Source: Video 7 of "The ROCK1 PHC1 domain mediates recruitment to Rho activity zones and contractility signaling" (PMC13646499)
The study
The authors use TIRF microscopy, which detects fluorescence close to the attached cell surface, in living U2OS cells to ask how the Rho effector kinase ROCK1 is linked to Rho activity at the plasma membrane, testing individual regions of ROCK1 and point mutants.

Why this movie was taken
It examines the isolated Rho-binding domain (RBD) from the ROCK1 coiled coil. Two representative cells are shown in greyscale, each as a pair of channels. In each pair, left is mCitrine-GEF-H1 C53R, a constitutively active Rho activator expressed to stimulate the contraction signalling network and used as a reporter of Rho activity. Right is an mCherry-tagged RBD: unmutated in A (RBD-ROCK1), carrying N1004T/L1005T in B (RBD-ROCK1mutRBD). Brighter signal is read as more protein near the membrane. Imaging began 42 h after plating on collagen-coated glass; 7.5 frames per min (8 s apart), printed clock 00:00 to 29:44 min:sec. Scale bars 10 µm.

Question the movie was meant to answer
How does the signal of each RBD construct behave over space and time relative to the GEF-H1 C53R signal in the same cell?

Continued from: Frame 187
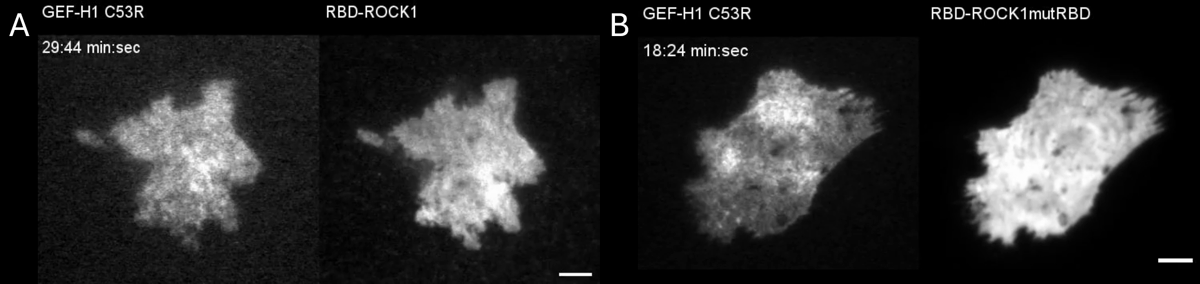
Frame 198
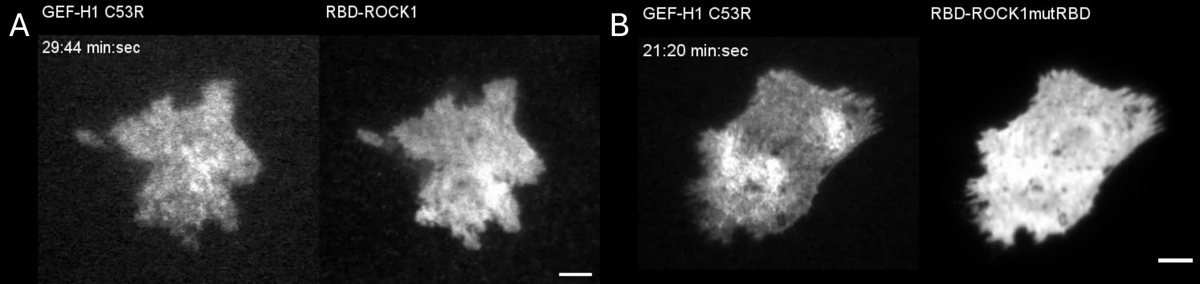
Cell B's Rho network falls quiet, sends a third wave through the lower body, then fires both regions together at 21:20. The frayed edge ignites 3 min 44 s after its previous ignition, close to the interval before, so one upper response per two lower ones now looks more secure. The same route leads there: GEF-H1 reaches the right flank by 20:32, weakens, reappears just below the frayed edge at 21:04 and is intense beside it at 21:20.

The lower body does not keep an even beat. Its centre is strongest at 17:52, 20:00 and 21:04, about 2 min 8 s, then 64 s apart. The longer wait follows joint firing, when GEF-H1 is nearly even at 18:56 and 19:28. Joint firing may leave more inhibition behind, or deplete a shared component.

This wave does not split cleanly. GEF-H1 spreads from the left margin and lower centre toward the right flank by 20:16, then weakens to a centre-to-right band by 20:48 as the lower centre begins to re-ignite, so splitting is not obligatory.

The mutant RBD stays broadly even when GEF-H1 quietens and when it surges, again consistent with lost Rho-GTP binding.

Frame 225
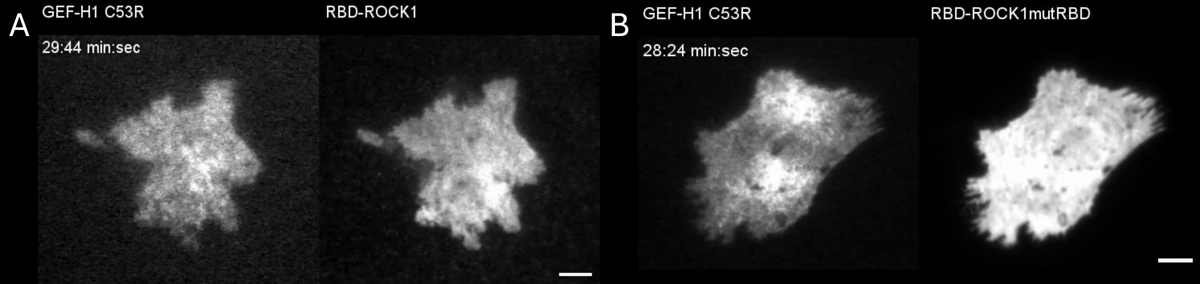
Cell B's Rho network keeps firing, but its upper region falls silent for several lower rounds. After the joint ignition GEF-H1 leaves the area beside the frayed edge, reaches the upper margin by 22:24 and remains only at the upper-left and left margins by 22:40. The lower body then peaks near 23:28, 25:12 and 26:32 while the upper region stays quiet from about 22:56 to 27:20. So the one-to-two ratio does not hold, and reaching the right flank is not always enough: the patch there at 24:08 to 24:40 does not climb to the frayed edge, and activity moves back into the lower centre by 25:12. The wave that starts at the left margin at 25:44 does climb, lying below the frayed edge at 27:20 before that edge fires at 27:36, as the left side ignites too. Both responses move inward to give strong upper and lower foci at 28:24. The long rest probably made the upper region easy to trigger.

The low-GEF central zone again separates the two foci.

The mutant RBD stays broadly even in both quiet and joint firing. Against the unmutated RBD's repeated foci in cell A, this supports N1004/L1005 being needed for Rho-GTP binding, though each construct is represented by one cell.

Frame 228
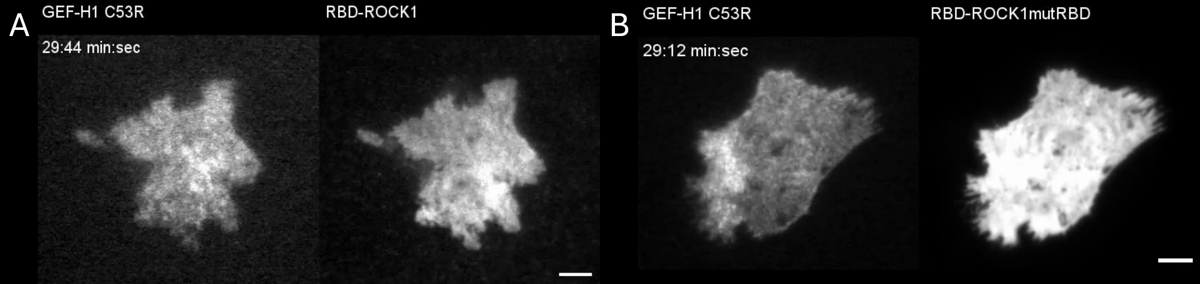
Cell B's large joint response burns out while the left margin fires, handing Rho activity from the interior to the edge. The upper GEF-H1 focus shifts about 10 µm toward the upper-left margin by 28:56, shrinking as it goes, and is gone by 29:12. The lower-centre focus breaks up by 28:40, leaving a small central remnant and streaks at the right flank that also fade, as expected if delayed inhibition follows strong activity.

By 28:56 GEF-H1 lights roughly 20 µm of left margin within 16 s, faster than the earlier waves could sweep it. That membrane probably recovered and fired almost together, which weakens my view that left-margin patches are simply one half of a splitting front. By 29:12 the band's brightest part lies slightly inward.

The mutant RBD shows neither the loss at the interior sites nor the gain at the margin, again consistent with lost Rho-GTP binding.

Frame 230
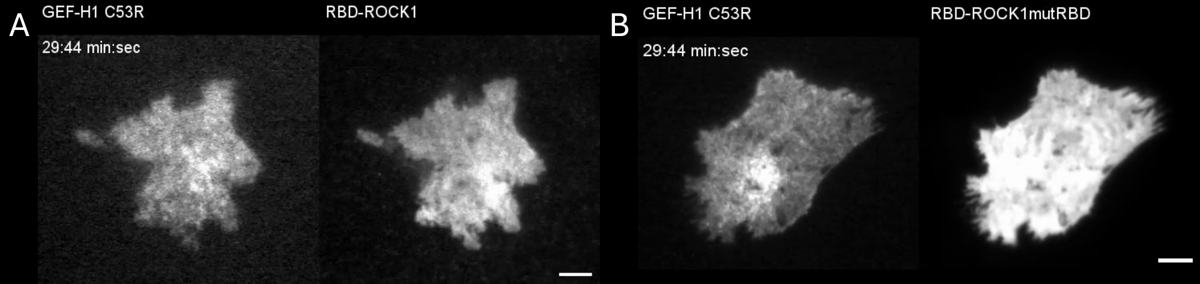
Cell B's Rho activity leaves the left margin and runs inward as a wave, returning to lower-centre membrane that had fired strongly at 28:24. GEF-H1's brightest zone moves inward by 29:28, then gathers into an intense focus by 29:44, roughly 10 µm in 32 s and close to earlier wave speeds, while the upper-left margin dims behind it. The overlapping intermediate state favours spread by local Rho amplification, perhaps reinforced where recovering membrane was ready to fire. The lower centre is active again about 80 s after its last peak, so even a large response leaves only brief inhibition there. The handover to the edge was therefore one leg of a back-and-forth pattern.

The mutant RBD ends its recording broadly even, without a matching focus. Across both cells, the unmutated RBD usually joins Rho pulses, though imperfectly, whereas the mutant visibly joins none. This supports N1004/L1005-dependent Rho-GTP binding recruiting the isolated domain, though weak recruitment could hide in the bright background.

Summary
GEF-H1 C53R loads Rho with GTP and is drawn back to active Rho. From earlier work, this amplification and slower myosin-linked inhibition make the membrane excitable [PMC7710677]; myosin and inhibition were not imaged here.

In cell A, Rho pulses and slow waves recurred until 29:44 without a fixed sequence. GEF-H1 and the unmutated RBD rose and fell together, most clearly in the left lobe (01:12, 04:40, 08:56, 13:28, 16:48, 22:24, 27:04), and a matched wave crossed from the lower lobe's right flank to the upper interior at 02:16 to 04:40.

In cell B, GEF-H1 waves travelled roughly 10–20 µm in 30–65 s. A lower and an upper region fired separately or jointly around a quiet central zone. Lower-body waves repeatedly climbed the right flank just before the frayed upper-right edge ignited (07:36, 14:00, 17:36, 21:20, 27:36), though some died there (04:56) and that edge also fired without them (01:12, 09:12). The mutant RBD formed no matching foci. Its signal brightened slowly across the cell, by roughly 16%, which probably reflects expression, adhesion or thickness rather than Rho pulses.

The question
The unmutated RBD follows GEF-H1 in space and time: their local fluctuations correlate at about 0.8, best with no delay at 16 s sampling, and a focus disperses within tens of seconds. The mutant RBD does not: its correlation is about 0.1, and where GEF-H1 rises by about 70% the mutant changes by less than 1%. In the paper's Video 1, the control-labelled channel is similarly flat and a Rho sensor follows GEF-H1, so the method can show both outcomes.

The movie clearly shows this contrast, but only partly explains it. It supports recruitment through N1004/L1005-dependent Rho-GTP binding without measuring binding. There is one cell per construct, and a bright mutant background, locally clipped late in the recording, could hide weak recruitment; the early, unclipped part gives the same result.

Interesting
1. Cell B's central zone, roughly 24 by 16 µm, stays low in GEF-H1 while waves pass around it (03:20, 14:16, 17:52, 27:20). The mutant RBD fills it about as well as its surroundings, so lack of contact is an unlikely reason; it may be poorly excitable, perhaps because of local cortex. Confidence is high for the pattern, low for the cause. Locally photoactivating a Rho GEF there, with actin, myosin and a membrane marker imaged, would test it.

2. Cell A's lower right flank holds more RBD relative to GEF-H1 than the rest of the cell at nearly all times, yet its pulses still track GEF-H1. A standing difference in contact or thickness explains most of this; RBD also faded somewhat later there after 03:52, so longer-lived Rho-GTP is possible. Confidence is moderate. Adding an independent Rho-GTP sensor and a membrane marker would separate these.

3. GEF-H1 contrast is about three times stronger in cell B than in cell A. A binding-competent RBD might occupy Rho-GTP, competing with GEF-H1 or endogenous ROCK. GEF level is a strong alternative, since Rho pulse amplitude peaks at intermediate GEF-H1 C53R expression [PMC7710677], and display scaling and cell differences also matter. Confidence is low. Measuring wave amplitude across many cells over a range of RBD expression, at matched GEF levels, would test it.

